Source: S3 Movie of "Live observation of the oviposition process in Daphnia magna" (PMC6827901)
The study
The authors film living water fleas (Daphnia magna) during oviposition, both of parthenogenetic (subitaneous) eggs and of the resting eggs made in sexual reproduction. They also use stained sections to study the eggs. Animals were kept at 23ºC in M4 medium; to obtain resting eggs they were crowded, up to 100 individuals in 700 ml. Animals that had moulted were moved to a dish with a little medium for filming.

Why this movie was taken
It is the whole-animal, stereo-microscope view (Leica S8AP0) of resting egg oviposition; a companion movie uses a light microscope. Per the paper, each ovary holds one resting egg, and the eggs are placed in the ephippium, a protective chamber. Single panel, no fluorescent marker or stain is mentioned, and no labels, clock or scale bar are visible in the first and last frames. Magnification differs between those two frames, and a second body lies beside the main animal; the paper does not say what it is. Frame interval is not stated.

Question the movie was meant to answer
How does a resting egg leave the ovary, and what happens to its shape and contents as it does so?

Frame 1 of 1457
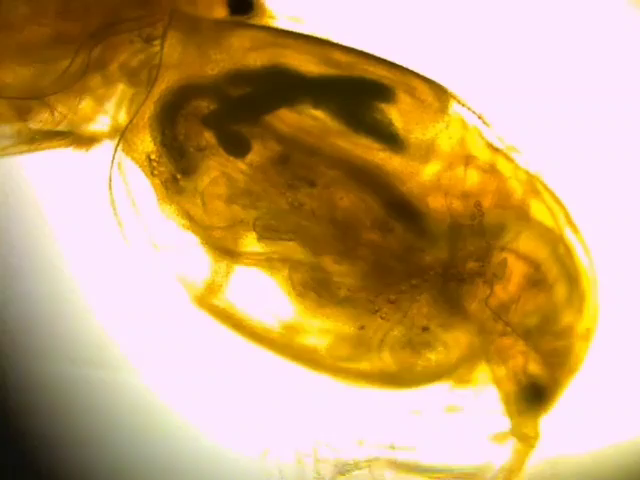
This sexual *Daphnia magna* female is probably already laying when the movie opens, with most of her egg material outside the ovaries. Her eye and the base of a swimming antenna mark the head, the thoracic limbs fill the ventral carapace, and the back arches over the brood space. In the sexual cycle, often induced by crowding, each ovary matures one large egg, laying follows soon after the moult, and the dorsal carapace becomes the ephippium that encloses the pair.

The opaque, lobed mass lies dorsal to the midgut streak, under the arch of the carapace and separated from the gut by a clear gap. That is the brood chamber, so the mass is probably one or two soft eggs drawn out along it. Its forked front could be the leading ends of two eggs or two lobes of one. At the rear it narrows, turns sharply and ends in a stalked knob lying over the trunk. In the paper's companion close-up of resting egg laying (S4), egg and ovary meet at just such a sharp angle behind, and the last of the ovary shrinks to a round knob beside it. I therefore read the knob as yolk still in one ovary and the stalk as the place of the oviduct. One still cannot show flow.

The test is whether the knob empties through that narrow neck and what the egg in front does as it receives the contents. A second body beside her is not yet identified.

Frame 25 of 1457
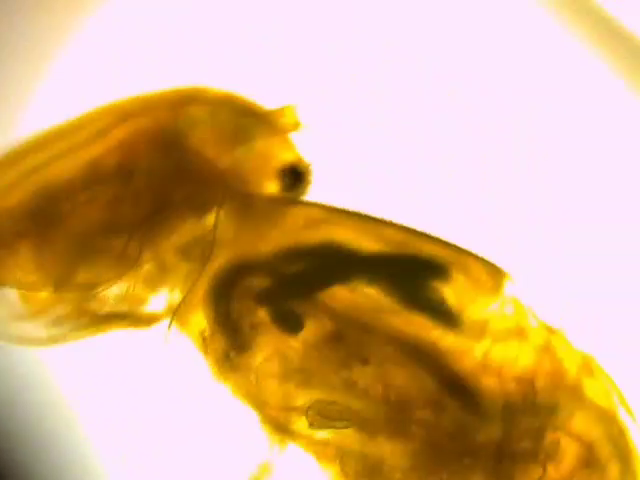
The female keeps the same arrangement: drawn-out egg material beneath the dorsal carapace, joined by a sharp bend and stalk to the rear knob that is probably the last yolk in one ovary. The whole view shifted and was refocused, so the mass's changed position is not yolk transport. The knob may already be a little smaller, but focus and tilt change too much here to separate slow emptying from optics.

She does seem to be alive and ventilating. A thin-edged lobe among her thoracic limbs is distinct at some moments and hidden at others, as expected if the limbs are beating. In *Daphnia* that beat drives water through the carapace for feeding and respiration.

The paler band curving from the rear of the mass toward the postabdomen is probably the hind part of the gut in the bent abdomen. The neighbouring body is another *Daphnia*: its head, with a dark compound eye, rests against her posterior back, and a long filament hangs across her rear margin from its limb region. Its sex is not yet clear.

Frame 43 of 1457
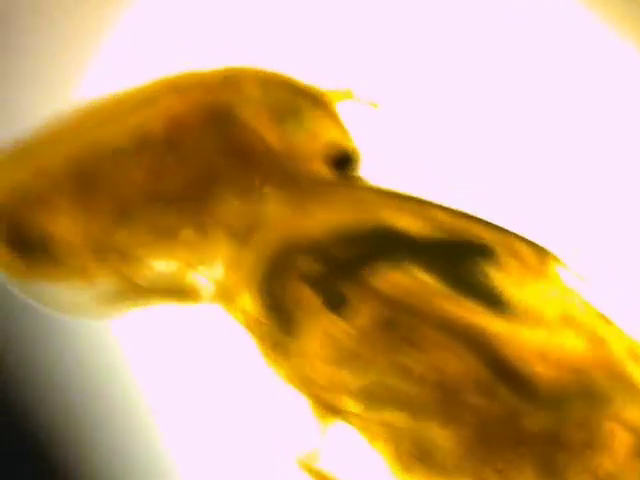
The female's yolk shows no clear net movement in this short stretch. The egg material in the brood chamber keeps its arched body and forked front, and the rear knob, probably yolk not yet out of the ovary, still hangs by its stalk at the bend where the oviduct should be. Egg material, midgut streak and carapace shift together as the field moves. The knob's brief ragged look is loss of focus, so I do not read it as a spurt of yolk through the duct. Any flow through the neck is therefore slow compared with these frames.

The thoracic limbs probably keep beating: the thin-edged lobe seen among them disappears, and their outlines blur at one point. She is therefore probably still ventilating during laying.

The neighbour's head stays against her back and moves along with her. A slender appendage tip shows near its eye, but I cannot tell an antennule from part of a swimming antenna, so its sex remains open.

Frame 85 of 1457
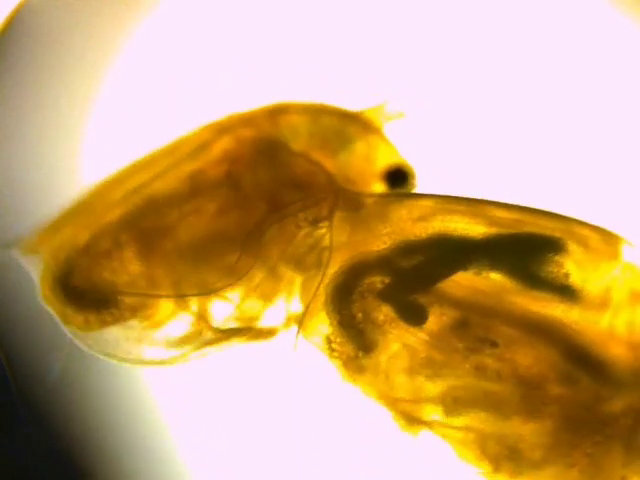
The female's laying continues too slowly to show a clear step here. With focus restored, the egg material in the brood chamber keeps its forked front and tapered rear, and the stalked knob, probably the ovary's last yolk, keeps its size to within the focus changes. A granular fringe lines the notch of the fork; it could be yolk at the eggs' soft leading edge. The paler arch separates clearly from the dark mass, which fits hindgut.

The neighbour is probably a male. It lies ventral side against her rear, and a long, tapering filament runs from its front limb region across her posterior margin. In *Daphnia*, males grip the carapace edge with hooked first limbs, which carry such flagella, and with their antennules. It is also alive: gaps between its limbs open and close, and the appendage tip near its eye changes reach. Attachment while eggs are entering the chamber would place sperm where they need it, but no sperm transfer is visible.

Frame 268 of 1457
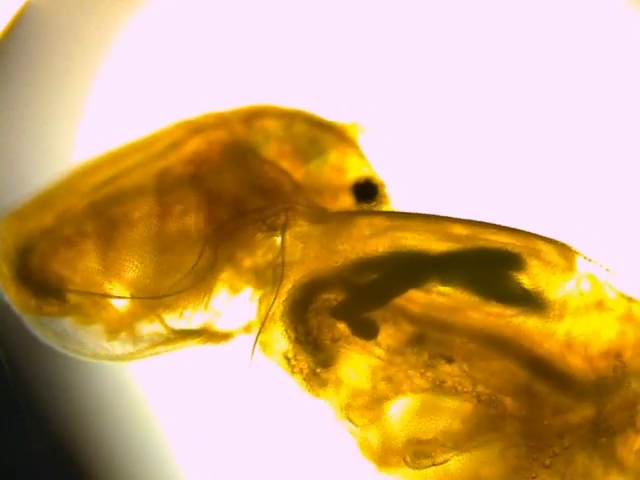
The female's yolk is now visibly moving forward. The notch between the two front lobes fills with opaque yolk from behind: in a view aligned to her trunk, the opaque depth across that notch rises by more than half. The stalked knob at the rear becomes slightly smaller over the same stretch. The change persists at several sharply focused moments while her trunk and midgut stay aligned, so focus alone does not explain it. This fits the ovary's last yolk passing through the narrow neck into an egg that lies in the brood chamber, pushing the contents ahead of it. The egg behaves as a soft bag that takes whatever shape the space allows. Her limbs keep shifting at the ventral gape, so she is probably still ventilating.

The probable male stays attached, with the same long filament across her rear margin. Twice, its postabdomen swings out beyond its carapace and draws back. *Daphnia* males have their genital openings there, so this could be copulatory effort. The strokes do not visibly reach her brood chamber, however, and cleaning or defecation would use the same movement. I see no sperm release.

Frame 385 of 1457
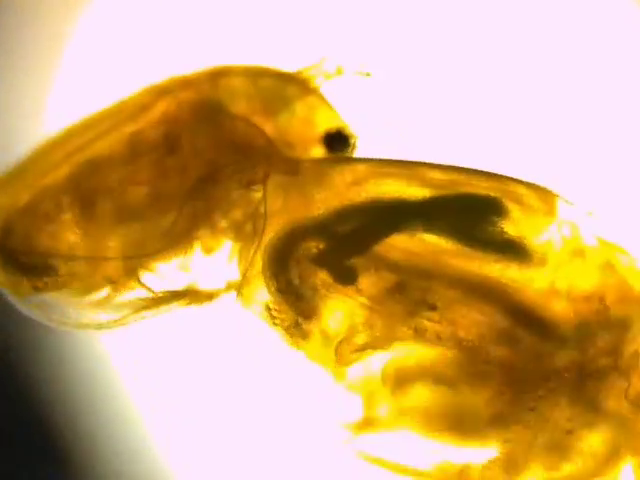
The female's remaining ovarian yolk goes on draining slowly. Aligned to her trunk, the rear knob loses roughly another tenth to a sixth of its projected area, while the front lobes of the egg material in the brood chamber advance a little and their notch stays largely filled. The stalk at the bend stays narrow throughout, as expected if the yolk is passing a tight oviduct in a thin stream, with no whole egg squeezing through at once. The part in front does not thin, so the flow is one way, from ovary to chamber. The frames do not show what drives it; ovary wall contraction and body fluid pressure are both possible.

Her thoracic limbs are still active: their lobes rearrange from moment to moment, and a wide gap now lies between them at the ventral gape, probably part of the ventilating beat.

The probable male holds on, its filament still lying across her rear margin, and makes one more postabdominal stroke out of its carapace. The branched tip that repeatedly extends past its head emerges from the dorsal side of the head and looks bristled, so it is more likely a swimming antenna than an antennule. No sperm transfer is visible.

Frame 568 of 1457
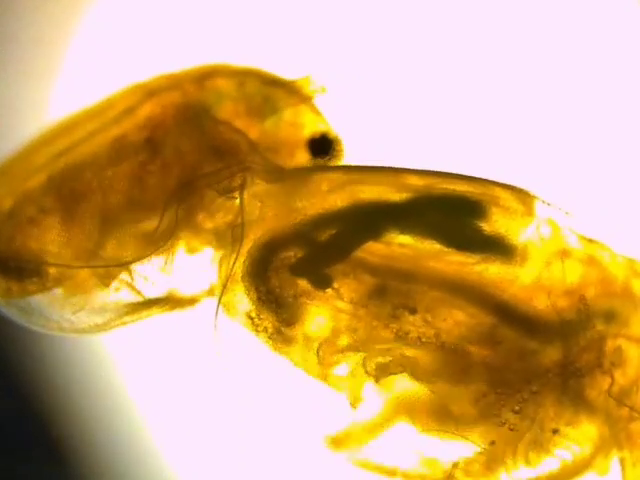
The female's ovary is close to empty. The rear knob has become a short stub: its projected area falls by about another third, and it is now half or less of what it was near frame 85. Meanwhile the front of the egg material fills out further, the notch between its lobes becoming shallow. Her trunk stays well aligned and in focus at both ends of the interval, so tilt is a poor explanation for a loss behind matched by a gain in front. The last yolk is probably passing from ovary to brood chamber through the neck at the bend. Her limb lobes keep opening and closing at the ventral gape, consistent with continued ventilation. Round, droplet-like bodies near the limb bases come into focus, perhaps lipid stores in fat cells; they are separate from the yolk mass.

The probable male remains in place and twice thrusts its postabdomen out of its carapace. Its long filament shows a free tip projecting past her rear margin, so that tip is not anchoring the pair; the grip probably lies nearer its base, where *Daphnia* males carry their hooks. I see no sperm transfer.

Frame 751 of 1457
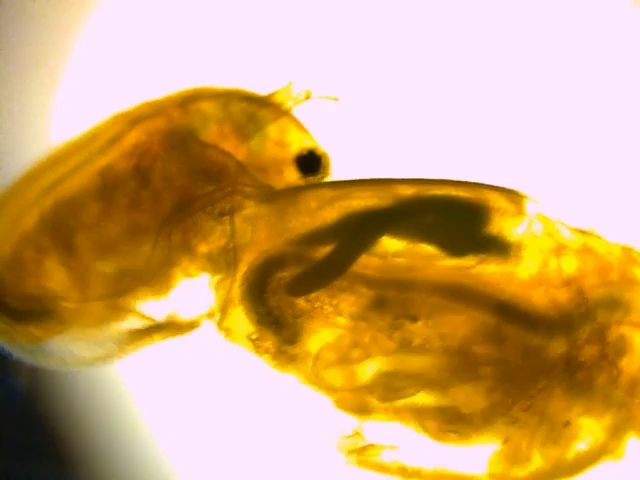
The last of this egg leaves the female's ovary. The stub at the rear dwindles to a small point by about frame 700 and is gone by about 736, leaving a smooth, blunt-ended rod whose tip stays at the bend where the knob's stalk was attached. The front of the egg material fills out at the same time, its lower lobe growing broad and the fork becoming blunt. The knob has therefore probably emptied through the oviduct into the chamber, and the rod is the egg's trailing end, already closed over and rounded. A slight roll of her body may add to the change, but the shrinking was gradual and the knob had been losing size long before it vanished.

A second rear arm, running dorsal to the first, separates more clearly. It is probably the trailing end of the other egg, from the far ovary, though which egg came first cannot be seen.

Her limbs repeatedly open and close the ventral gape. The probable male remains attached and makes two more postabdominal strokes, with no visible sperm transfer.

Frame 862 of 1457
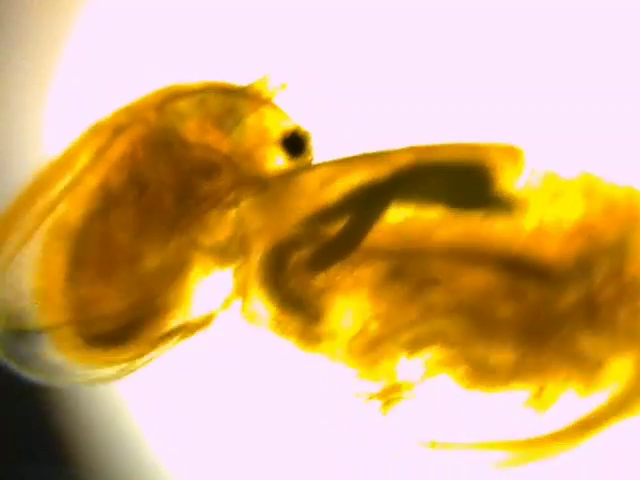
The female has the egg material lying in the brood chamber in its new form, and nothing further visibly enters it. The rear rod stays smooth and blunt through several sharply focused moments and the knob does not return, which favours a finished discharge over a brief effect of tilt or focus. The egg has not rounded up: it is still long, with a broad front and a narrow trailing end. The slight flattening of the mass at the end comes as her whole body tilts and focus softens, so I do not read it as yolk flow. She also moves more strongly, shifting her limbs along the ventral gape.

The probable male changes posture repeatedly: its postabdomen thrusts out early in the interval, its dark hind trunk then curls tightly forward inside the carapace, thrusts out again, and is curling once more at the end. This is active abdominal flexing, perhaps a mating effort, though postabdominal cleaning would look similar. Its head stays against her back. The filament hangs across her rear margin until focus softens at the end. No sperm transfer is visible.

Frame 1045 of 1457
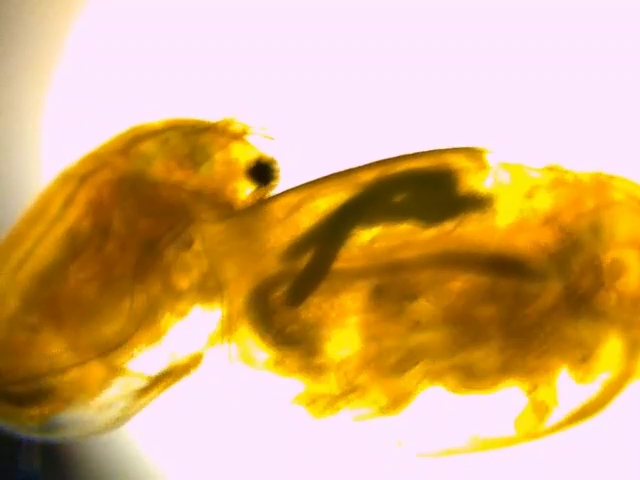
The female's laid egg material holds its shape, and the two eggs become easier to tell apart. As her body tilts to a more level posture, the two rear arms show as separate blunt ends, probably the trailing ends of two eggs lying side by side. A pale spot opens inside the broad front, faint near frame 958 and distinct by the end. Light now passes where opaque yolk overlapped, so the spot is probably a gap between two eggs or lobes, opened by settling or by her change of tilt. The ventral bulge of the front was present before this interval and is only hidden when focus softens. The rear rod stays smooth and blunt, and with no ovarian knob left there is no sign of further yolk being discharged.

The probable male makes two full cycles, curling its hind trunk tightly forward and then thrusting its postabdomen out, and ends uncurled. Its filament lies across her rear margin whenever focus is sharp. No sperm transfer is visible.

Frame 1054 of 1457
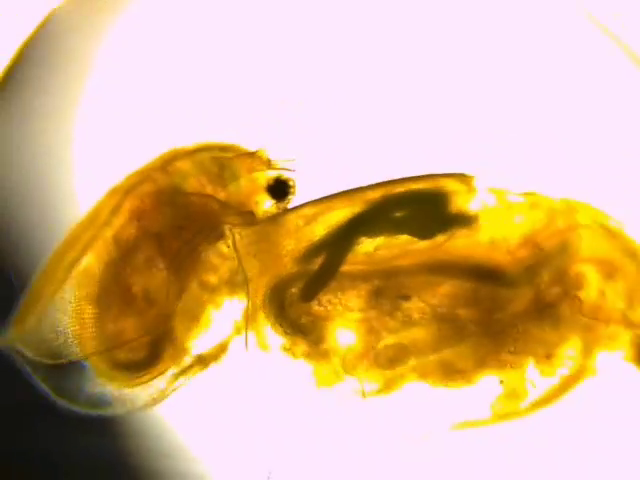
The female's eggs do not change in this short stretch. The pale spot inside the front of the mass looks clearer through the refocusing, so it is a real gap in the opaque material, most likely between the two overlapping eggs, and not a passing blur. The ventral bulge beside it also remains. The mass looks smaller only because the view zooms out: rod, front part and carapace shrink together, so no yolk is lost from the brood chamber. The rear rod is still smooth and blunt, and its narrow form shows that the egg is not yet recovering a rounded outline.

The probable male curls its hind trunk forward again inside its carapace. The dark band of its gut, earlier lying back toward the rear, now bends into a tight hook. This could be renewed copulatory effort or cleaning. Its filament is sharply seen hanging across her rear margin, so the pair are still attached, but no sperm transfer is visible.

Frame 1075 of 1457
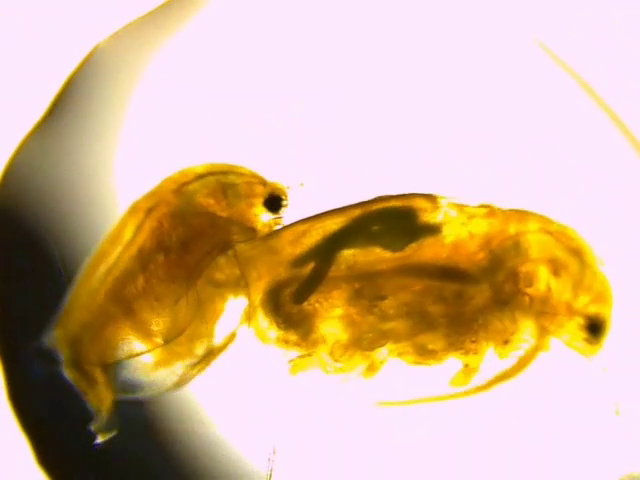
The probable male straightens its hind trunk in one quick stroke, driving its postabdomen out of the carapace. The hooked gut stays curled forward at first, then the trunk unrolls and the paired terminal claws emerge past the ventral rear margin. The postabdomen then swings farther backward and remains extended. This confirms muscular flexing and extension of the trunk, but the claws point away from the female and never approach her brood chamber. That makes this stroke more likely pushing or carapace cleaning than insemination, although it could be part of a repeated mating effort. The male's head stays against the female's back, and no sperm release is visible.

The female's eggs stay as laid: they shrink with her midgut only because the view widens, and the two blunt rear ends and ventral bulge keep their form. The pale spot narrows, which a slight tilt or the wider view would do to a gap between two overlapping eggs.

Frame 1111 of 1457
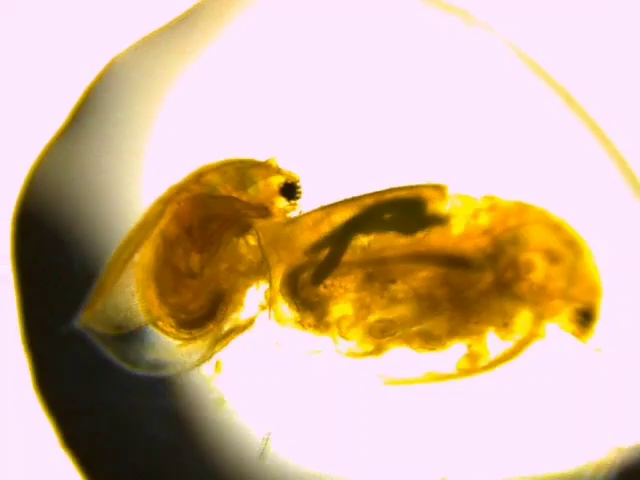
The probable male reverses its stroke. Its postabdomen snaps back inside the carapace, then the whole hind trunk pulls forward more slowly and stays tightly curled. The dark gut hook moves from the rear corner toward the limbs, and the vacated rear carapace becomes translucent enough to show its fine cuticular mesh. Trunk flexor muscles are probably drawing the body up while the carapace stays in place. The male's head remains against the female's back, and its filament still hangs across her rear margin. Extension and recurling now look like one cycle, suiting either repeated mating effort or cleaning; the curl brings the postabdomen toward its own limbs, and I see no sperm release.

The female's eggs lie still in the brood chamber. Both rear ends keep their blunt tips, the ventral bulge remains, and the pale spot varies with focus but never closes, as a gap between two bodies would.

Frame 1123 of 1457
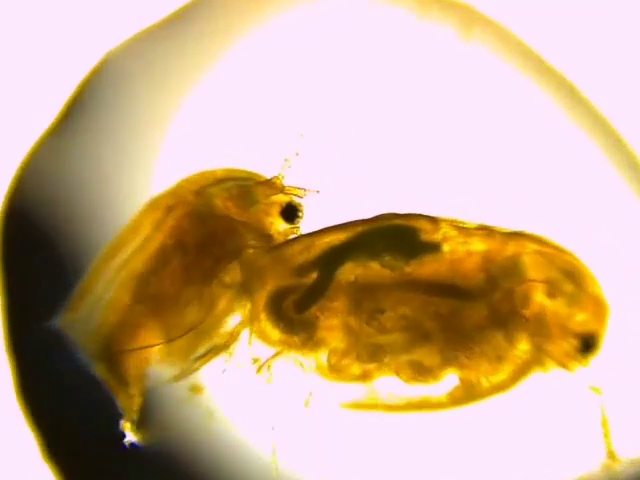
The probable male begins another extension of its hind trunk, so the flexing is a repeated cycle. The trunk stays curled at first. The dark gut hook then unrolls abruptly, and the postabdomen shoots out past the ventral rear carapace and stays there, its tip narrow and claw-bearing. Trunk extensor muscles probably drive this. The stroke again points away from the female's brood chamber, which still favours pushing or cleaning over insemination, and no sperm release is visible. A branched swimming antenna also comes into view above its head as the trunk extends.

The female seems to move too: an appendage, probably a swimming antenna, appears below her head, fine bristles show at her ventral rear, and her body rolls slightly. The pale spot in the egg mass vanishes with this roll, which fits a line of sight between two overlapping eggs better than a thin place in the yolk. Both blunt rear ends persist, so the roll changes the view and not the eggs.

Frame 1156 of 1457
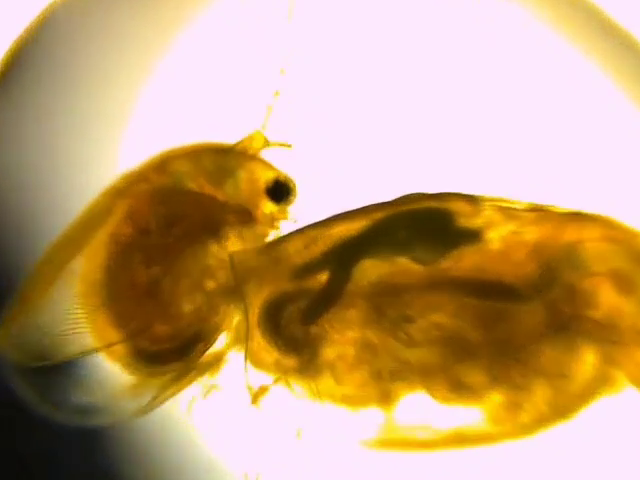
The probable male completes another flexing cycle. Its postabdomen first retracts quickly into the carapace; the hind trunk then draws forward more slowly and tightens into a compact curl, with the dark gut hook moving toward the limb region. Flexor muscles in the trunk probably do this inside a carapace that stays almost still: as the body withdraws, both rear valve margins and the fine cuticular mesh become visible. Having the same fast withdrawal and slower curl as the earlier cycle suggests a repeated motor pattern. It could serve mating effort or cleaning, and I see no sperm release. Its filament is again distinct across the female's rear margin, so the pair remain in contact while it flexes.

The female's eggs stay where they were laid. Both rear ends keep their length and blunt tips and the ventral bulge persists; the mass enlarges only with magnification. The male's strong flexing has no visible immediate effect on the eggs' shape.

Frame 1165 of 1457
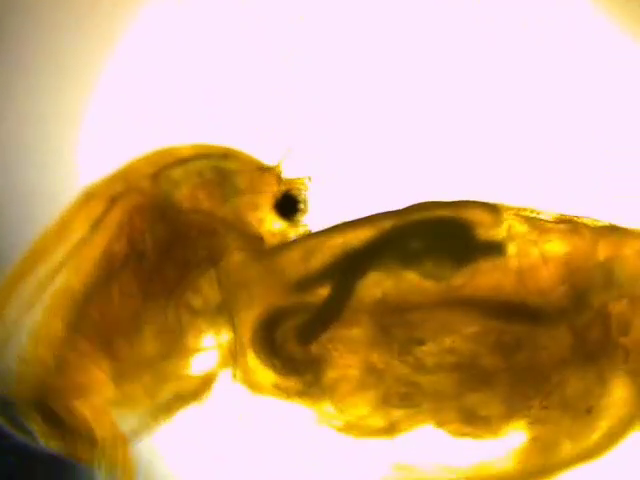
The probable male extends its hind trunk again, so the repeated motor pattern continues. The trunk is still tightly curled at first, then the dark gut hook unrolls abruptly and the postabdomen drives out past the ventral rear carapace, where it stays. Trunk extensors probably power this fast phase, in contrast to the slower recurl. Its limb region opens at the same time, leaving a bright gap near the female. The stroke again points away from her brood chamber, which still fits pushing or cleaning better than insemination, and I see no sperm release. Its head stays against her back throughout.

The female's eggs keep their form. Both blunt rear ends and the ventral bulge persist, and the pale spot returns faintly as focus and tilt shift, which supports a gap between two overlapping eggs. The male's stroke has no visible effect on them.

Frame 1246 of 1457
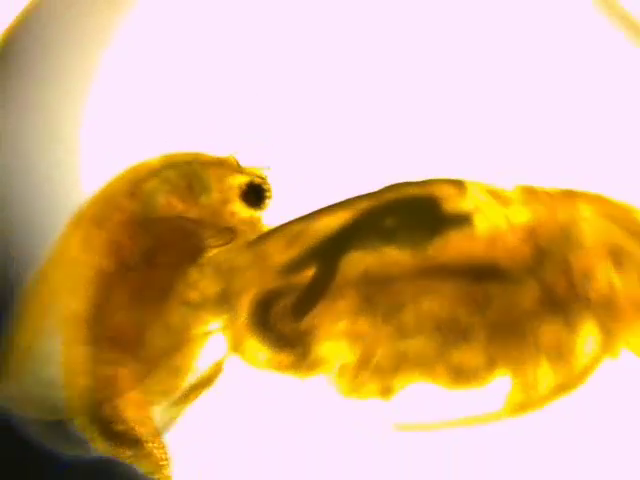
The probable male keeps its flexing rhythm, completing two more curls, each followed by extension of the postabdomen past the rear carapace. Its latest five extensions, from about frame 1072, come roughly every 42 to 48 frames, closer together than its earlier strokes, so a motor rhythm in its trunk nerve cord probably drives alternating flexors and extensors. In the second cycle the postabdomen is withdrawn while the gut hook still lies at the rear corner, and the trunk tightens afterward, as before. The filament returns across the female's margin when in focus. The strokes still point away from her brood chamber, and I see no sperm release, so mating effort, pushing and cleaning all remain possible.

The female makes one brisk movement: her ventral limb region blurs and a wide gap opens, then closes again. The laid eggs do not respond. Both blunt rear ends and the ventral bulge keep their form, and the small pale spot persists. Neither her own movement nor the male's flexing visibly reshapes them.

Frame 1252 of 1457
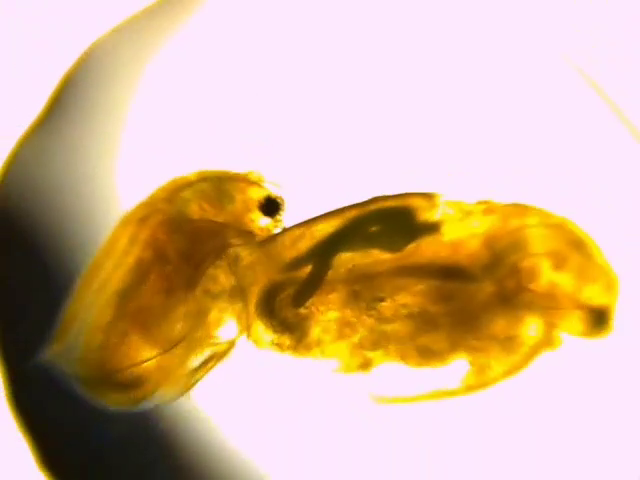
The probable male begins the withdrawal phase of another flexing cycle. Its postabdomen is still outside the ventral rear carapace at first, then is drawn fully inside within a few frames, leaving the valve margin smooth and closed around it. The hind trunk has not yet tightened: dark material, probably gut, still lies near the rear corner. That repeats the earlier order, with the quick pull of the postabdomen coming before the slow curl, so separate sets of trunk flexors may drive the two phases. A fine curved line crossing the rear carapace, seen in many earlier views too, is probably a valve margin. Its head stays against the female's back, and I see no sperm release.

The female's eggs stay unchanged in the brood chamber. They shrink along with her midgut and the male as the view widens, both rear ends stay blunt, and the pale spot sharpens with focus, so it does not show new yolk movement.

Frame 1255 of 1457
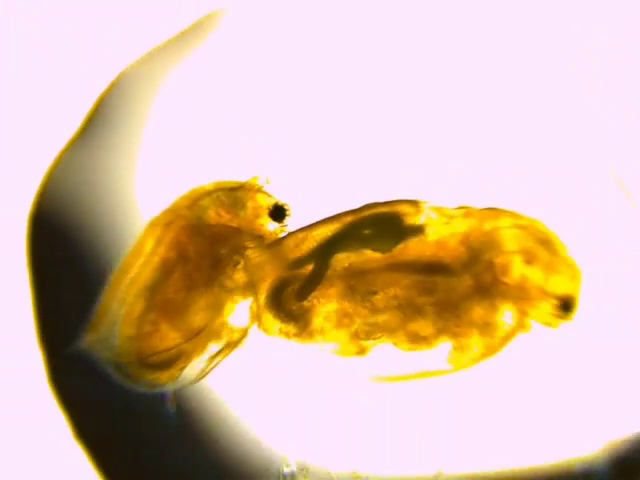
The probable male is held in the withdrawn phase of its cycle, and its hind trunk may be starting the slow curl. The postabdomen stays inside the carapace, and the clear gap along the ventral valve lengthens toward the rear as the trunk or limbs pull away from it. The dark material, probably gut, still lies near the rear corner, so most of the tightening has yet to come. That fits the earlier order, with flexors first retracting the postabdomen and then drawing up the trunk. The fine curved line keeps its place on the carapace, as a valve margin would. I see no sperm release.

The female's eggs show no change. Eggs, midgut and body shrink together as the view widens, both rear ends stay blunt, and the pale spot persists.

